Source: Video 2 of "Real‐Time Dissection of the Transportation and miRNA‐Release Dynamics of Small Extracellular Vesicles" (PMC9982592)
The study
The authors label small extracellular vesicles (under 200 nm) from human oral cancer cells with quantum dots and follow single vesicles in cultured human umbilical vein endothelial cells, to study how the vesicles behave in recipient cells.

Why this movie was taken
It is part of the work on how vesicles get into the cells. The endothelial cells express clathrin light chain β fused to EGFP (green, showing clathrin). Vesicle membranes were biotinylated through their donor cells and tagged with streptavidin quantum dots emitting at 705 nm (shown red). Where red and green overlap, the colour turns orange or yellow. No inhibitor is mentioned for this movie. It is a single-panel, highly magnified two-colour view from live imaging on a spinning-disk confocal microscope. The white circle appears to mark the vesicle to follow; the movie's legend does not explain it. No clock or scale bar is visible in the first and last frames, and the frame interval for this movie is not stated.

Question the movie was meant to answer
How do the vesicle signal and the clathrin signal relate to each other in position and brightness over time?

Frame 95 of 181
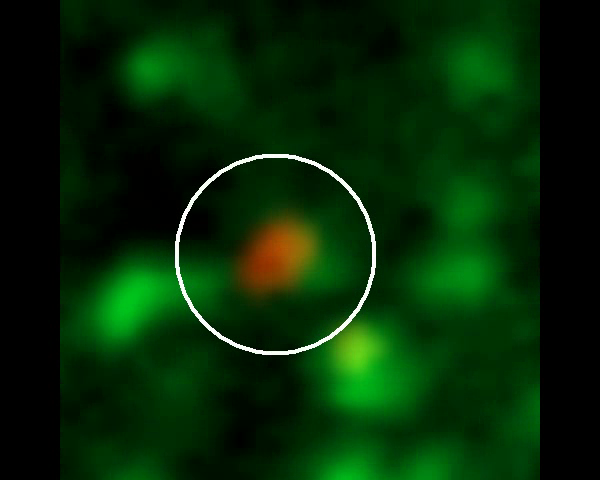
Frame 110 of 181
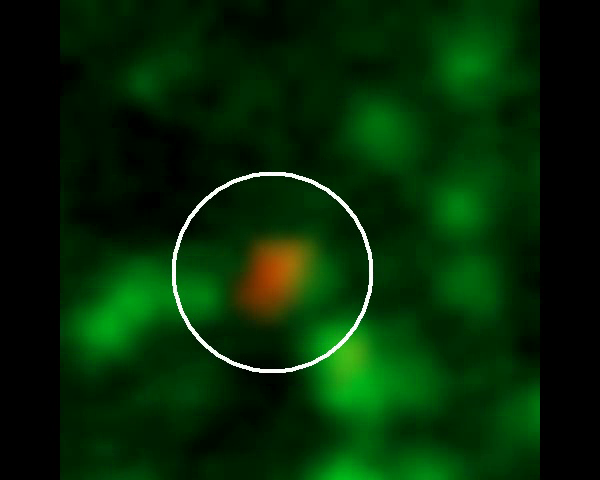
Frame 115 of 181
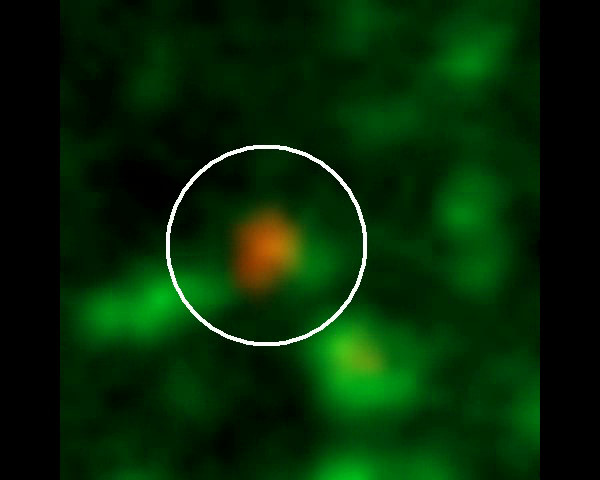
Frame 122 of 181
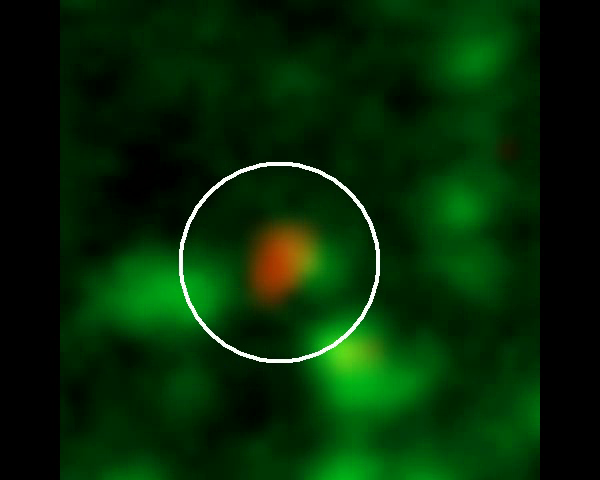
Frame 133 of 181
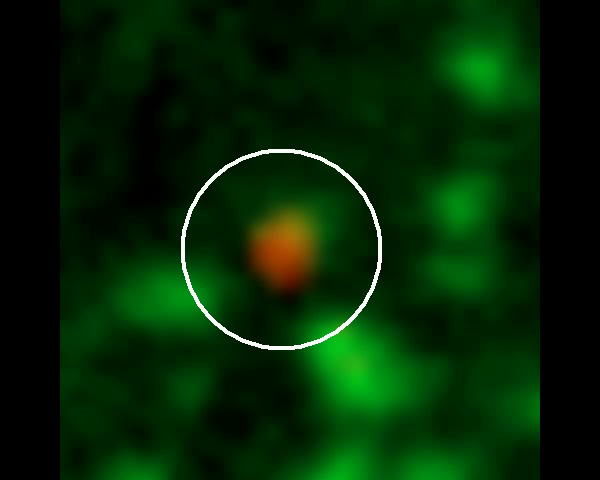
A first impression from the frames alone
The vesicle's clathrin partner swings around it without leaving or enclosing it. Seen: the clathrin spot lies on the lower to lower-outer flank at 95-114, directly outward at 119-124, and on the upper-outer side from 129, nearly on top at 134. It then stays mostly upper-outer to the end, still off-centre, while it also follows the vesicle's translations. The notes mention single shifts but not this ordered swing of roughly a quarter turn. Known: a canonical coat encloses its cargo and is lost soon after scission, whereas early endosomes can carry flat clathrin microdomains organised by Hrs that do not enclose cargo. Inference: a rotating endosome with a clathrin patch, or a vesicle rolling around the rim of a small pit, would explain a fixed-distance, changing-angle partner better than a normally maturing pit.

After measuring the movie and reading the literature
Clathrin spot shifts sides beside a moving vesicle
In one event, a clathrin spot travelling with a tumour vesicle changed side by about 50 degrees within a few seconds and ended up closer, but the movie cannot tell whether one spot moved or a second replaced it, nor whether the vesicle was in a coated pit or an endosome.

This rests on one event, and the test that would separate one moving clathrin spot from two successive ones did not decide. Tests of compartment identity and true enclosure cannot be run on this movie.

The circled vesicle acquires a clathrin partner late on. I fitted both in every frame. From frame 93 to about 127 the partner sits to the right of the vesicle; over about ten frames it moves to the upper right and stays there, wandering by some 20 degrees. The change is 46 to 56 degrees depending on how red bleed is treated. In the vertical component a step fits much better than a steady swing; in the horizontal only slightly. The distance falls from 27 to 18 display pixels uncorrected, or from about 34 to 21 at the step itself with free bleed. So the reader's ordered quarter-turn at fixed distance is wrong, while a real change of side remains.

It is unlikely to be an artefact. Other clathrin does not shift, the vesicle hardly moves at the decisive frame while the clathrin rises 11 pixels, and the step survives every bleed correction tried. After the step, partner and vesicle share fast jitter (r 0.67 and 0.84), whereas none of four neighbouring spots does (-0.36 to +0.09). That association is the firmest result.

Reorientation of one attached patch is my leading reading, at about 45 percent; its long axis turns too. Counting against it, the vesicle's own axis barely turns, the distance changes, and fading at the right with brightening at the upper right describes the data nearly as well.

Endosome, partly coated pit and growing coat all remain open. The offset is about one spot sigma, there is no scale bar or bead registration that I found, and early green partly copies red. "Without enclosing it" is not established.

The paper says clathrin approaches and wraps the vesicle. Its Figure 4g shows the spot at right at 63.82 and 77.36 s and upper right from 89.61 s, without comment that I found. The stamps imply about 6 s for the change (inference). Neither other movie opened shows clathrin.

Abrupt endosome rotation, cargo rotation around pit closure, partial coats and endosomal clathrin microdomains are known. What is left is a single modest example, and a caution that wrapping was illustrated by an off-centre, unresolved association. Registered raw data with AP2 and Hrs or Rab5 would settle it.

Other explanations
1. Two clathrin structures in succession, or gain and loss along one patch: about 35%. For: intensity falls at the right and rises at the upper right; two fixed spots give right/upper-right amplitudes about 64/10 before, 26/67 during 125-134 and 6/85 after. Test run: at 125-134 one moving spot leaves rms 7.88, two fixed spots 8.79, but the moving spot has more freedom and the same gap is present outside the transition (8.48 vs 9.23 at 113-124; 7.74 vs 8.72 at 135-150), so it does not discriminate. Against: no resolved second peak; both states share the vesicle's jitter only if both are attached (jitter was tested after 128).
2. Clathrin coat gradually enclosing the vesicle, the authors' reading, as sole cause: about 10%. For: shorter distance, persistent green. Against: change is a sideways step, and with free bleed there is no further approach after 129. It may coexist with the others.
3. Channel registration, exposure lag or colour bleed as cause of the step: about 10%. For: early green copies the red shape; the neighbour pair shows about 8 px offset that varies. Against: other green does not move, the step survives fixed and free bleed correction, offset-velocity correlations are weak (-0.11 to -0.34). A constant offset may still explain part of the off-centre position.

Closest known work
Nearest: PMC11304332 (opened): endosomes carrying gold nanorods show rapid, discontinuous angular displacements. Same: abrupt reorientation of a cargo compartment. Differs: nanorod orientation, no clathrin.
PMC5638882 (opened): transferrin nanorods rotate on the membrane, quieten as clathrin pits enclose them, then rotate after fission. Differs: cargo orientation, not cargo-clathrin bearing.
PMC2667253 (opened): VSV enters in partly clathrin-coated vesicles. Same: incomplete coat. Differs: virus, no sideways step.
PMC6062606 (opened): clathrin comes and goes with HRS on tracked endosomes. Differs: EGF cargo, no angle.
PMC2592694 (opened): dengue particles join pre-existing pits, clathrin colocalised 83 s on average. Differs: no offset analysis.
Left as new: only that in one event the bearing of clathrin relative to an extracellular vesicle changed abruptly.

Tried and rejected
Smooth quarter-turn at fixed distance: rejected. Whole-field shift: rejected for the step. Bleed as cause of the step: rejected, including free per-frame bleed; kept as contributor to early green and absolute offset. One moving versus two fixed spots: run, did not discriminate. Steady approach after the step: uncorrected data suggest it, free-bleed fit does not. Red axis as rotation marker: inconclusive. Yellow neighbour as registration control: usable only early. Native pixel size: not obtained. Could not be run: third marker, surface quenching, bead registration, raw data.

